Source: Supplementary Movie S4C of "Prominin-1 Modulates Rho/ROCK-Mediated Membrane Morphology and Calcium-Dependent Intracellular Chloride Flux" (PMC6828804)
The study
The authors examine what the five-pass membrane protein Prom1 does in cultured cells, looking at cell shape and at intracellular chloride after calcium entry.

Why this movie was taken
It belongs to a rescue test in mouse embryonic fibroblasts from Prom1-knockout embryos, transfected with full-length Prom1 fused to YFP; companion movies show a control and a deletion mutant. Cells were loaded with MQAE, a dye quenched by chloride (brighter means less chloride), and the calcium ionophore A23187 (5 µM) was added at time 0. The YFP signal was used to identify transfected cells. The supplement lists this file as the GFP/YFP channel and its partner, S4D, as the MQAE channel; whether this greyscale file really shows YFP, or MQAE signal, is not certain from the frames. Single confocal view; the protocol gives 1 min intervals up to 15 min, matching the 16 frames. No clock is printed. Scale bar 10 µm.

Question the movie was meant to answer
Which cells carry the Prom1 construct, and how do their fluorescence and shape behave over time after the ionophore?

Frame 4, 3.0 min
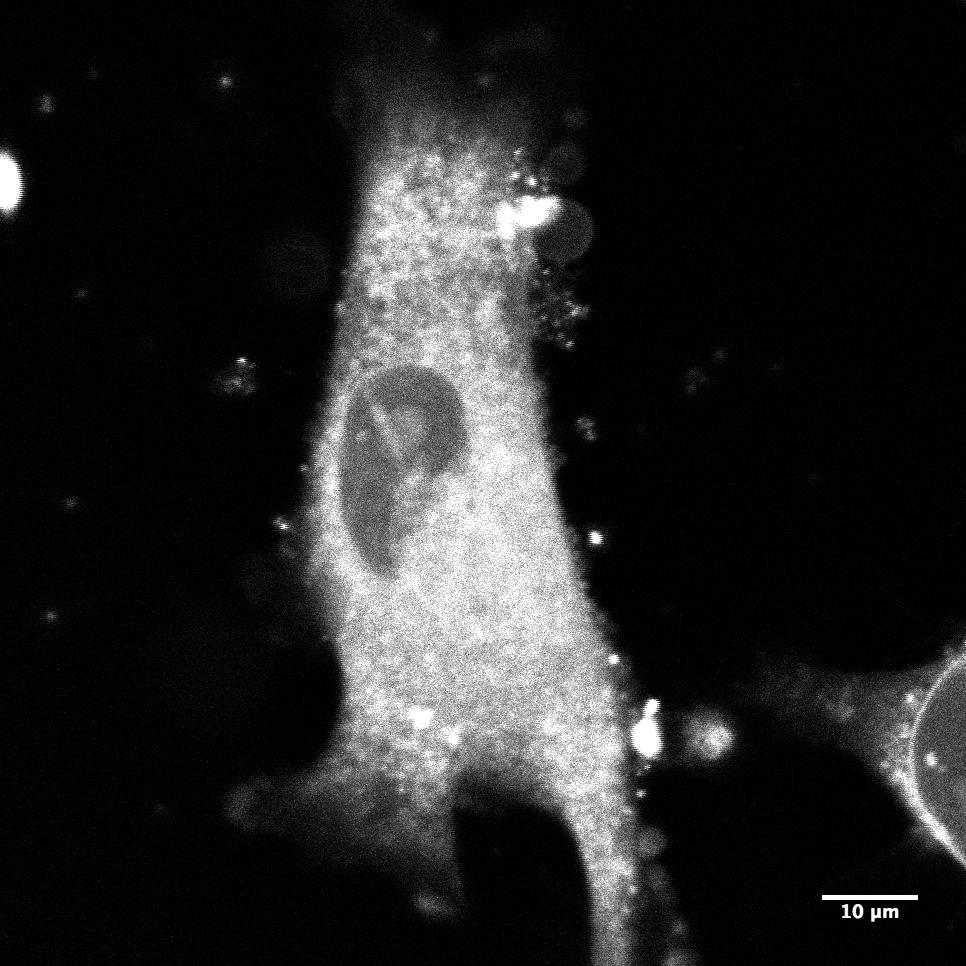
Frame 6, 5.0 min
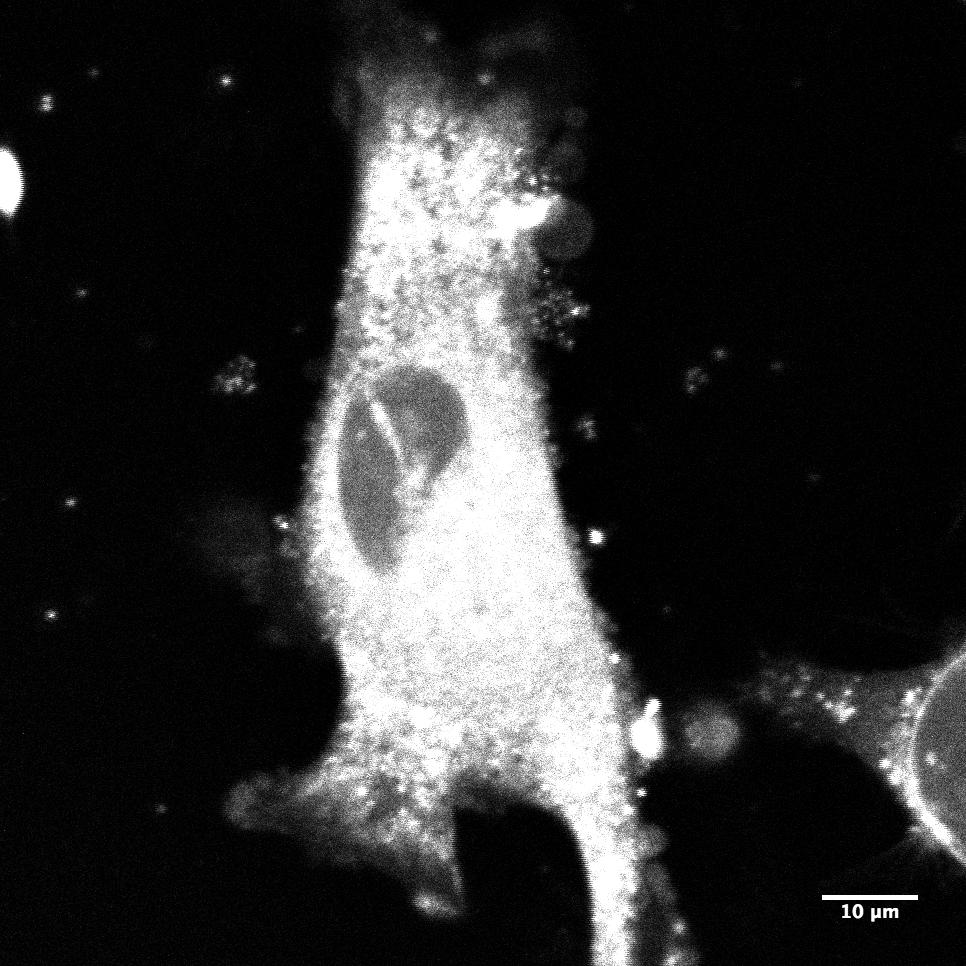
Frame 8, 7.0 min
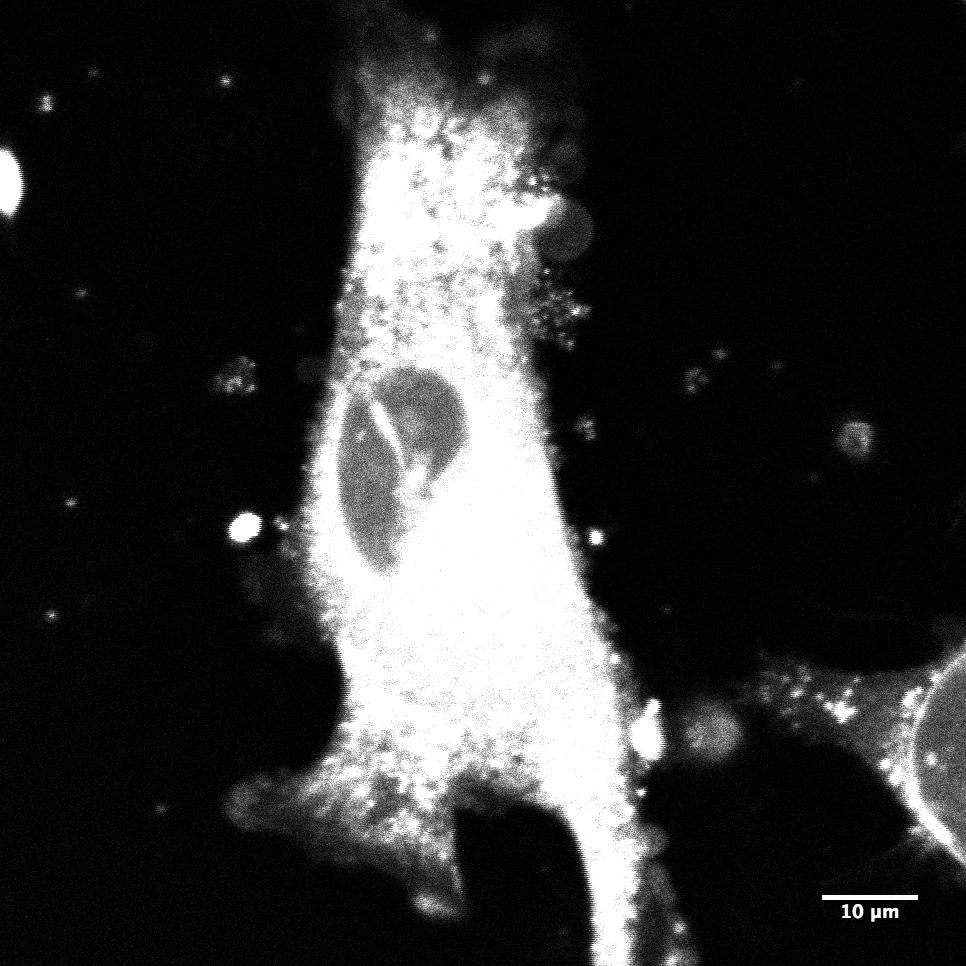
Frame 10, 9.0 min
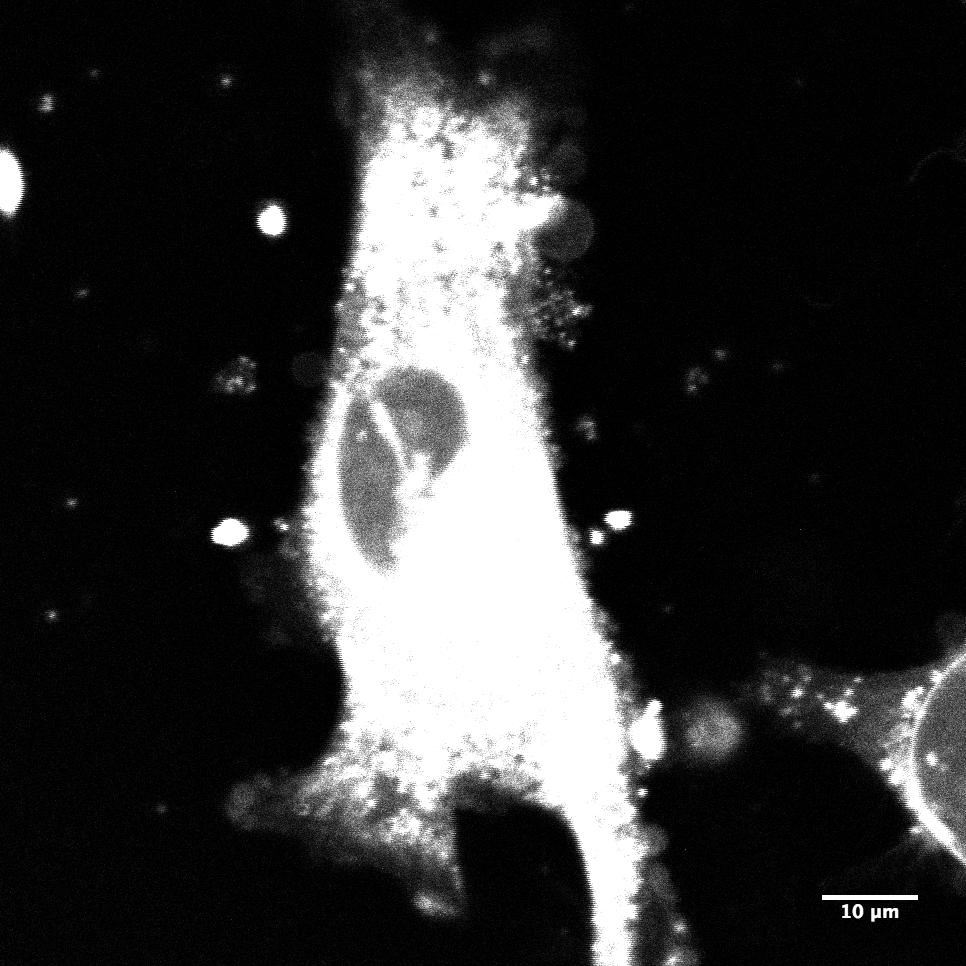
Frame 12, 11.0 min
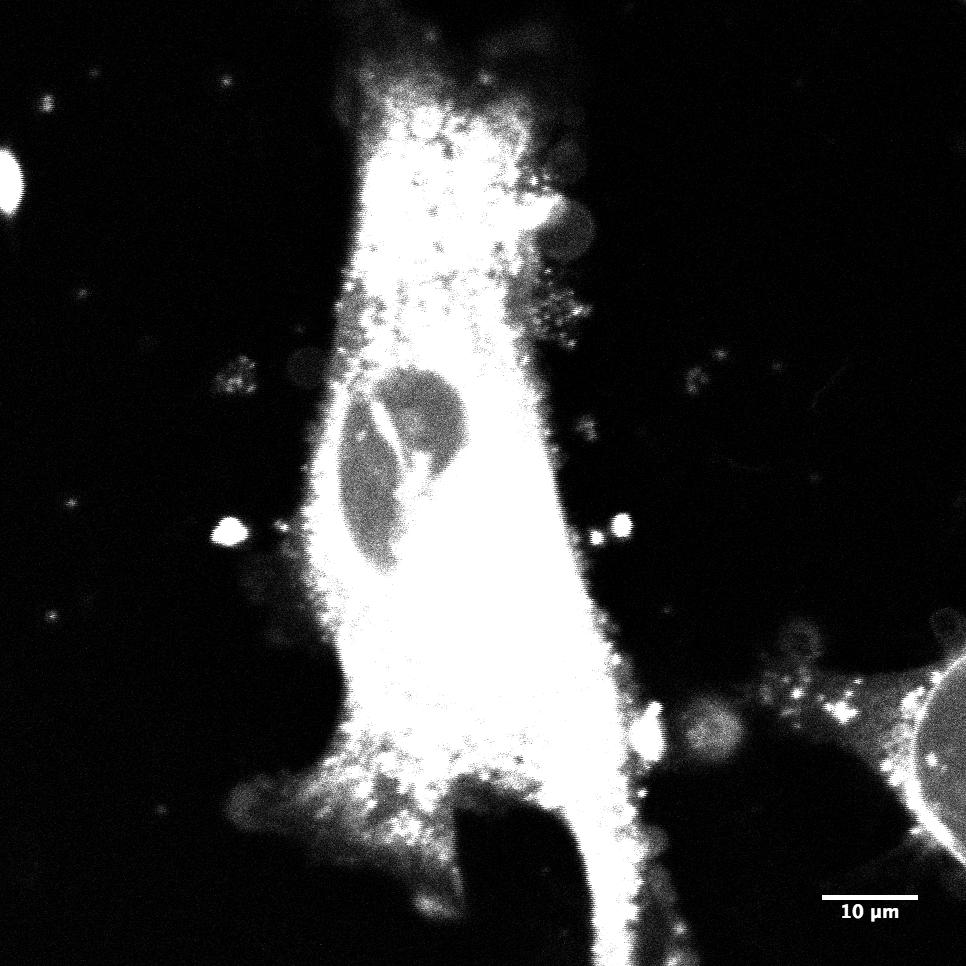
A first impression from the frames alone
Cytoplasm brightens to saturation while the nucleus stays nearly constant. Frames: from 5 to 9 min the granular cytoplasm fills to clipping while both nuclear lobes stay mid-grey, at similar sharpness. Established: chloride passes nuclear pores freely, so a cytosolic fall should reach the nucleus within seconds. Inference: the rise is not a simple cytosolic chloride readout. MQAE may be accumulating, bound or de-quenched in organelles, or another fluorophore may be entering membranes. This limits what the rescue assay can claim.

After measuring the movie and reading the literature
Chloride dye brightens less inside one nucleus
In one Prom1-rescued fibroblast, and less securely in one knockout cell, a chloride-reporting dye brightened more in the cytoplasm than in the nucleus after a calcium ionophore, but four other cells checked do not clearly show this, so the cause and its generality remain untested.

MQAE is quenched by chloride. If chloride leaves the cytosol, the nucleus, which exchanges small ions freely (established), should brighten with it. The reader saw the cytoplasm turn white while the nucleus stayed grey in a Prom1-rescued fibroblast.

The tests that would settle the cause, namely organelle markers, lifetime imaging, in-cell calibration, unclipped raw data and vehicle controls, are not available. What follows concerns six cells in four MQAE movies.

The movie is the MQAE channel, because Supplementary Fig 7A prints this cell under that label. In frames 4-16 focus is steady by the YFP partner and the nuclear edge. The nucleus rises 1.23- to 1.25-fold, so it is not constant. The cytoplasm starts at 221/255 and clips, which exaggerates the contrast. A clipping correction gives 1.55-fold in the left strip, 1.84 at the top and 2.1 in the tail, the last about 1.8 after YFP correction. A proportional model predicts 61% clipping at frame 9 against 97% observed. Against this, a freer fit gives nearly proportional rises, 1.23 against 1.19, and my noise law is extrapolated beyond the grey levels where it was measured. Some nuclear rise is haze from outside, since it falls towards the nuclear core.

The knockout movie S3B, almost unclipped, gives the second case: from first to last frame the cell rises 2.44-fold and the nucleus does not. That gain comes early, before frame 4, and the dim cytoplasm rises as much as the mean, so bright puncta alone do not explain it. After frame 4 nothing rises there.

Four cells do not clearly show the effect. The S4C neighbour ends at 1.32-fold in both compartments. In wild-type S3A, nucleus and whole cell rise alike once a focus jump at frames 7-8 has passed, and its neighbour behaves similarly. S4A shows the reverse, with a focal shift.

My best reading, about 45%, is limited to the S4C cell: an extranuclear dye component on top of a shared change that could be chloride. Clipping with haze is the main rival, at 20%. Continued dye loading is possible because no wash is mentioned in the Methods passage read, but this is inference.

The paper prints these images without discussing compartments. Its plate-reader assay still separates wild type from knockout, though by less, so the genotype difference may stand. That MQAE intensity alone is not a chloride measure is known. This is a modest new example of a known caution, not a discovery.

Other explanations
1. Clipping plus haze, true rises nearly proportional: 20%. For: start at 221/255, free-SD fit, proportional neighbour. Against: 61% v 97% and 32% v 71% clipping; S3B is almost unclipped.
2. Focus, thickness or shape: 10% for S4C frames 4-16 (YFP and edges steady, but tail YFP rises 18%). It dominates frames 1-4, S3A at frames 7-8 (cell fold 1.56 to 2.87 in a minute) and S4A.
3. Chloride fall confined to organelles: 10%. Cannot be separated from dye accumulation without lifetime imaging.
4. Fluorescence of A23187 in membranes (recalled, not verified): 5%. No unloaded control.
5. Other, including genuine cytosolic chloride fall plus nucleus-specific quenching or binding: 10%.
YFP bleed-through is not a credible cause, since YFP is flat after frame 4 in most regions.

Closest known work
Nearest: PMC8481871 (opened): MQAE lifetime imaging in glia, stating MQAE is quenched by more than chloride and needs calibration per cell type. Same: MQAE brightness alone is not chloride. What is left as new: only a nucleus-cytoplasm mismatch after A23187, secure in one cell.
PMC2526990 (opened): uses MQAE lifetime to get a chloride-only parameter in neurons; no compartments in the passages read.
PMC7392015 (opened): washed and calibrated MQAE intensity on an LSM710; no compartments in the passages read.
PMC9102027 (opened): MQAE in protoplasts, subtracts dye leakage and disclaims strict quantification.
PMC11405016 (opened): cites Hori et al. for membranes and homology; found passages do not test chloride.
Searches found no direct precedent in open papers; older quinolinium-dye papers are not covered.

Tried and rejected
Constant nucleus in S4C: rejected (x1.23-1.25). YFP as channel or cause: rejected. My earlier statement that puncta account for the S3B gain: withdrawn, because low percentiles and median rise equally. General claim across movies: withdrawn, 4 of 6 cells do not clearly support it. Clipping fits at 100% (bound value 700): ignored. Phase-correlation drift near 0: may lock on the scale bar, not used. Blebs as cytosol standard: inconsistent (bleb1 36 to 40, bleb4 82 to 146). Folds from frame 1 in S4C: focus-confounded. Stern-Volmer ceiling: not claimed, no constant available for these cells.

